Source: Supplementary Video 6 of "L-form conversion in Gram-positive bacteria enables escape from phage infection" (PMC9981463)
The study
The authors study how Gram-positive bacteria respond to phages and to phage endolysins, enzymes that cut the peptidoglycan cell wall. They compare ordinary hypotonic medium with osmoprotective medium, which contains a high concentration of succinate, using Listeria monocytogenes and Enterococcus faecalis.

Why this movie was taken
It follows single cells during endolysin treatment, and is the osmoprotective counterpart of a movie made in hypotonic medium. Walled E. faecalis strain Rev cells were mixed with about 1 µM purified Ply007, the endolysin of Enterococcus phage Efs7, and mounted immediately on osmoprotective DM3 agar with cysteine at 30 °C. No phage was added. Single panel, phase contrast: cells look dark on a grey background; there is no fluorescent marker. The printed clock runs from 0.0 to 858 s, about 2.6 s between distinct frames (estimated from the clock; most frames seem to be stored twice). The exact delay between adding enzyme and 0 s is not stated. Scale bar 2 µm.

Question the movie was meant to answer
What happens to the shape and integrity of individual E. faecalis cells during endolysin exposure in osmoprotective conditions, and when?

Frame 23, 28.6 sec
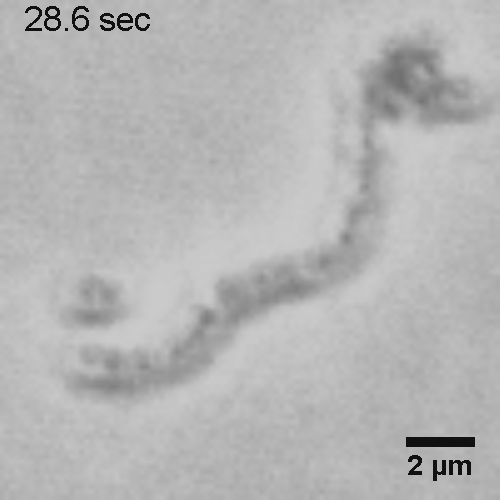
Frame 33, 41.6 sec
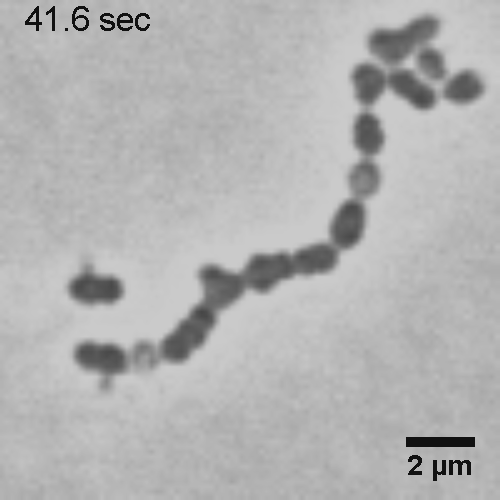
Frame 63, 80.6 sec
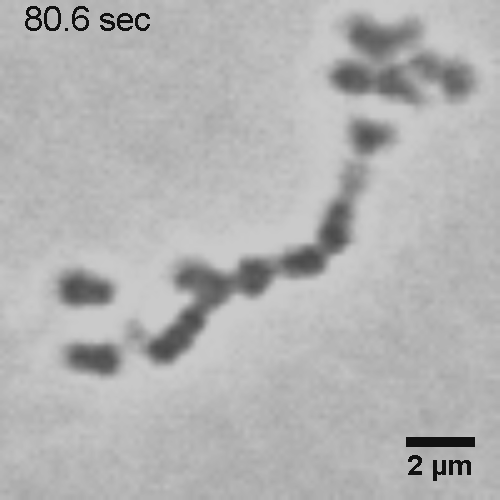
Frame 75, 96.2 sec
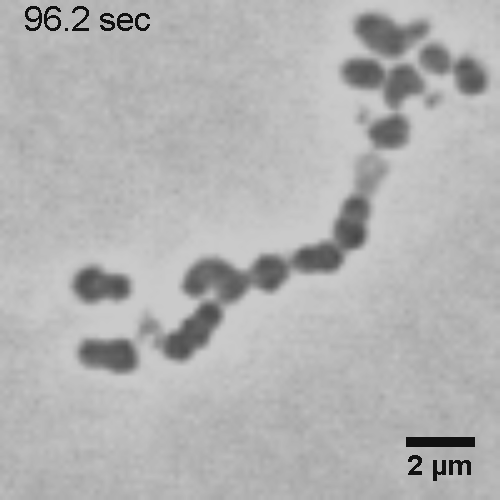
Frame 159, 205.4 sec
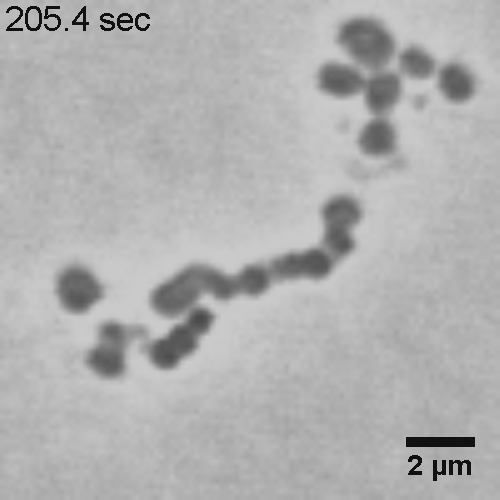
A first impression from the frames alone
Several sister pairs collapse into one body, with the smaller half usually draining into the larger. Frames: the uppermost pair starts as two linked cells; one arm shrinks until a single body remains by about 170 s. The tailed pair in the cluster becomes one compact body. In the free doublet the small half dwindles to a point, and the cell beside the arch is drawn in by 252 s. The notes treat these as separate events and call the uppermost sister a side lobe. Inference: once the wall stops setting shape, connected protoplasts may behave like joined bubbles. Membrane tension gives the smaller one higher pressure, so it empties into the larger and speeds up near the end. The final tip is withdrawn within a few seconds, which fits. The late bud of the three-lobed segment runs the other way, from cell to small bud, which suggests wall-driven squeezing instead.

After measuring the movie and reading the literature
Joined bacterial halves merge as walls fail
In one movie, six joined pairs of Enterococcus halves or neighbours collapsed as an enzyme opened their walls; five of six shrank into the partner that began slightly larger, but the exception and the timing do not fit simple joined bubbles.

What cannot be tested comes first: this movie has no marker for wall, septum, membrane or pressure, so the cause of the flow is inferred.

What is seen is real. In six of six selected pairs of joined halves or neighbours, one lobe shrinks away. In the free doublet the right lobe falls from about 0.8 to 0.59 µm by 125 s while the left passes 1.0 µm by 146 s. Area stays level and phase darkness falls about 11%, so most contents probably reach the partner. That check was sound for one pair only; the lower-left pair loses somewhat more.

The first reader's 'usually smaller into larger' holds in five of six. With two near ties and a chance probability of 0.11, this is suggestive, not proof. The vertical pair goes the other way: its upper half is smaller from the first sharp frames, overtakes its sister near 140 s and absorbs it over several minutes.

The bubble explanation is therefore undecided, not refuted. Its predicted final rush is clear in one of four donors, the arch neighbour near 250 s; the doublet speeds up and then slows. Two lobes also grow while smaller than their source: the arch bulge, and the lower-left bud, which opens just as its partner's arm empties within about 13 s. These suggest that wall still squeezes contents toward a fresh opening.

I slightly prefer lesion-directed extrusion through an unfinished septum, at about even odds. A bleb or bulge on the receiver comes first in three of six events. It is ambiguous in the lower-left pair and not clearly seen in two, and in the tailed pair the tail lies at the donor's end, against my reading. A lesion may start the flow and membrane tension finish it.

Elsewhere, one Listeria rod empties most of both halves into a bulge at its constriction, leaving a remnant of each. In hypotonic medium none of three pairs drains.

The source paper prints stills of this movie and describes turgor-driven extrusion; the supplement models a single bleb. The passages and figures I opened do not discuss pair collapse. Nearest related work reports membrane extrusion or protoplast escape through damaged wall. What is left as new is modest: six events in one movie, with mechanism open.

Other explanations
1. Membrane tension as main director (joined bubbles), about 25%. FOR: 5 of 6 directions (p = 0.11); doublet and arch neighbour speed up for part of the time. AGAINST: vertical pair crosses over from smaller to larger; arch bulge and lower-left bud grow while smaller than their sources; terminal snap clear in 1 of 4; doublet slows at the end. A mixture, with a lesion starting flow and tension finishing it, fits well and is not excluded.
2. Fusion of separate, completed protoplasts, about 10%. AGAINST: touching neighbours in the upper cluster stay separate for minutes. FOR: septum state is not visible; the arch neighbour may be a separate cell.
3. Donor loses contents outside while partner swells by itself, about 12%. FOR: darkness losses of about 11% (doublet) and 14% (lower-left), remnant at the tailed pair's emptied end; lone cells swell too (0.65 to 0.92 µm²). AGAINST: doublet area stays level with no ghost of the lost half.
4. Focus or overlap artefact, about 3%. Blur affects parts of 13-34 s and 63-91 s, notably the tailed pair; the other changes span long sharp stretches.

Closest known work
Nearest opened: PMC9981463, the source (passages): same cells and extrusion through wall lesions. Left as new: one joined half emptying into its partner, its direction and timing.
PMC5589764 (opened in passages): endolysin makes wall holes in B. subtilis and membrane extrudes, presumably by turgor; vesicles rather than pair collapse in the passages read.
PMC5847170 (opened in passages): lytic enzymes enable protoplast escape from the sacculus in osmoprotective medium; no sister-half emptying in the passages read.
Not opened, search openings only: PMC5123018, linked Listeria L-form vesicles; PMC7264237 and PMC7590531, E. faecalis protoplast enlargement. Ten searches gave no direct match among the openings shown; older non-open work was not reachable.

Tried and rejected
- My first draft said breach-directed flow was 75% likely and the bubble reading 'not supported'. Counting blebs (3 of 6 clear, 1 ambiguous, 2 not seen) and adding the arch pair to the size score (5 of 6) weakened that.
- Extra test, vertical pair before splitting: upper half smaller from the start, supporting the exception; no clear bleb seen on it, against my account.
- Automatic neck finding on early doublet frames failed; inscribed circles used.
- Width profiles of pairs touching neighbours were contaminated.
- Doublet spherical-volume sums rise 0.66 to about 1.0 µm³ by assumption of round sections; not used for transfer.
- A quadratic fits doublet donor area better than a line, but the slope later slows.
- Listeria automatic segmentation failed; judged by eye.

